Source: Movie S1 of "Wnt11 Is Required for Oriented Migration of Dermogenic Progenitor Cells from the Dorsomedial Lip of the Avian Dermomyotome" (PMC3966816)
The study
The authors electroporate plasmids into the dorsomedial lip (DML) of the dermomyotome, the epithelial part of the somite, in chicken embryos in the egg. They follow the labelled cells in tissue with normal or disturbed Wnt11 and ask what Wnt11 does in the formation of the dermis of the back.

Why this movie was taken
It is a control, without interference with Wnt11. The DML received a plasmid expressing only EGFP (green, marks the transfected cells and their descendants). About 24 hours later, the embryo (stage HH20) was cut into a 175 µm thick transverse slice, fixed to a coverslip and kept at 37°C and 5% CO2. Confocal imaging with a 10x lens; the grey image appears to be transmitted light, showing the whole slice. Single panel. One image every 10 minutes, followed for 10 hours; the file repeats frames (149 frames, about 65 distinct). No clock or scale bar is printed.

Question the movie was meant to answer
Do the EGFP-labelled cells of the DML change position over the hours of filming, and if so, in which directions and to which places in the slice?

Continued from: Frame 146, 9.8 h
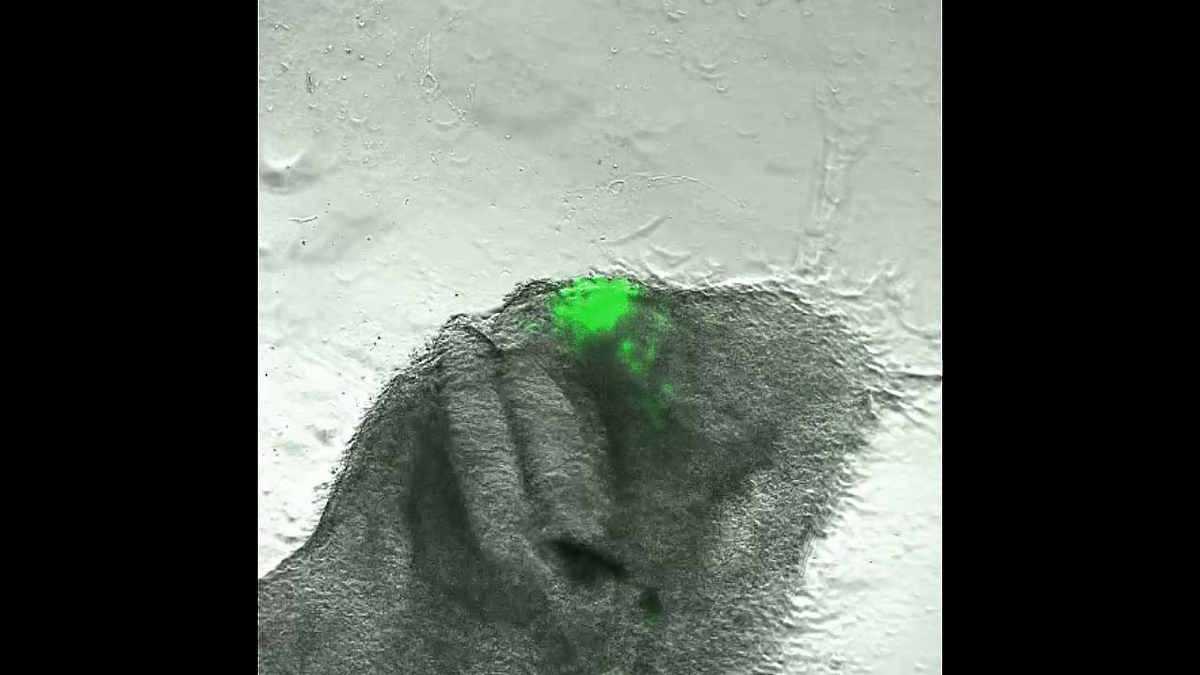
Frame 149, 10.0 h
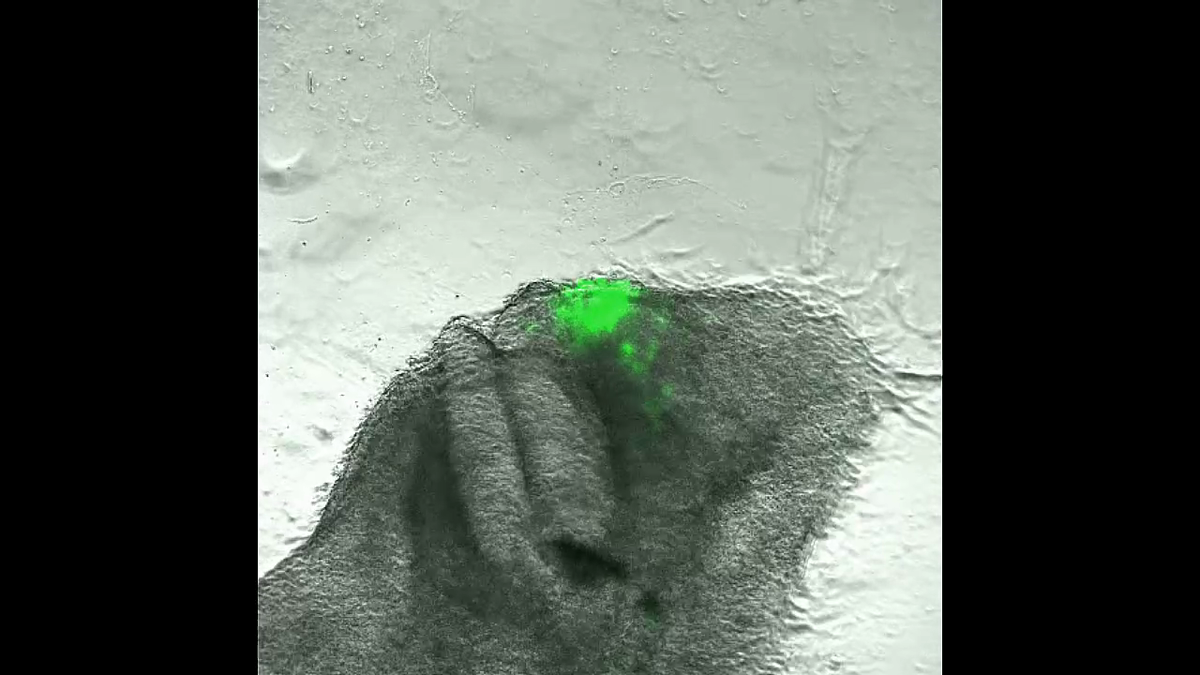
The DML-derived cells do not measurably change position in this last imaging step. The core, the medial group beside the neural tube and the ventrolateral patches keep their places to within the tissue's slight shift. The loop's lateral limb dims, and the weakest signal farthest laterally fades. Both changes coincide with an altered transmitted-light texture, so a small focus change explains them better than cells leaving or losing EGFP.

Over the 10 hours, the labelled cells keep a cohesive core but fill the gap between it and the ectoderm, mostly within the first 3 h. One labelled cell or small group can be followed from a bump on the lateral margin at about 1.5 h to a distinct body beneath the ectoderm by 7.1 h; its net gain on the tissue is only one to two cell diameters, mainly toward the ectoderm. Labelled cells ventrolateral to the core, along probable dermomyotome or myotome, and a small medial group beside the neural tube mostly keep their places. No labelled cells visibly cross the midline. In a 175 µm slice viewed at low magnification, movement in depth or within the saturated core could go unseen, so core cohesion does not rule out active migration there.

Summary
The DML is the dermomyotome's medial growth edge. From other work, it responds to neural tube signals, expresses Wnt11, and supplies cells to dermomyotome, myotome and dorsal dermis; dissociating dermomyotome cells move both into the subectodermal space and into the myotome (PMC4730126). Here EGFP marks electroporated cells and their descendants but not their fate.

At 0 h, labelled cells form a dense cluster beneath the ectoderm, beside the dorsal neural tube, with some already trailing ventrolaterally. From about 1.1 to 3.0 h they fill the thin space up to the ectoderm, and a bump grows from the lateral margin. That bump becomes a lobe, rounds up from about 6.2 h, and is a distinct labelled body beneath the ectoderm by 7.1 h. A medial group beside the neural tube is faintly detectable from about 2.6 h and brightens in place by 7.1 h. The ventrolateral string changes pattern mainly when focus changes.

The core ends more ventral and lateral. Part of the early shift is field drift; later, the dorsal neural tube and overlying surface carry it. The ventral opening closes almost completely by about 6.8 h, and unlabelled cells spread from the slice's edges.

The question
Partly answered. Labelled cells change position modestly. The best-supported movement is dorsal and dorsolateral, into the subectodermal space toward prospective dermis: the cluster's upper margin gains about one cell diameter on the surface, mostly by 3 h, and one cell or small group separates at the lateral margin. Compare 0.3, 1.7, 3.0 and 7.1 h. Most labelled cells remain in the core. Ventrolateral cells (probably dermomyotome or myotome) were already there at 0 h and mostly move with the tissue. The medial group lies beside the neural tube, short of the midline, without a traceable arrival. In the study's second control slice the same tendency is plainer: labelled cells reach the ectoderm and their medial front closes about a quarter of its distance to the neural tube's midline. Focus, depth, saturation and possible labelling of ectoderm limit this movie, which does not by itself establish dermal fate or any role for Wnt11.

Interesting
1. The medial group brightens about threefold between 6.0 and 7.1 h at a site where it was already faint, then holds its place. It could be DML descendants that had moved medially before or early in filming, or electroporated neural tube, crest or ectoderm cells changing depth. Confidence is moderate that it is real and low for its origin. Deeper z-stacks, nuclear EGFP and staining for Pax3, Sox10 and laminin could separate these.

2. Unlabelled cells spread from the labelled-side lateral edge by about 1.5 h, and a branched process leaves the surface near the cluster by about 8.1 h, whereas the core stays compact. This could reflect different adhesion or a wound response at the cut edge. The outgrowth is clear, but its cause is uncertain. Ectoderm and mesenchyme markers, and varied substrates, would test it.

3. The cluster's labelled area grows by roughly two fifths between 0.3 and 10 h, partly by filling up to the ectoderm and partly by merging with neighbouring signal. Cells may be spreading, accumulating, dividing or gaining EGFP, or brighter signal may simply look wider. Confidence in the cause is low. Unsaturated stacks with nuclear counting, EdU and phospho-histone H3 would tell.

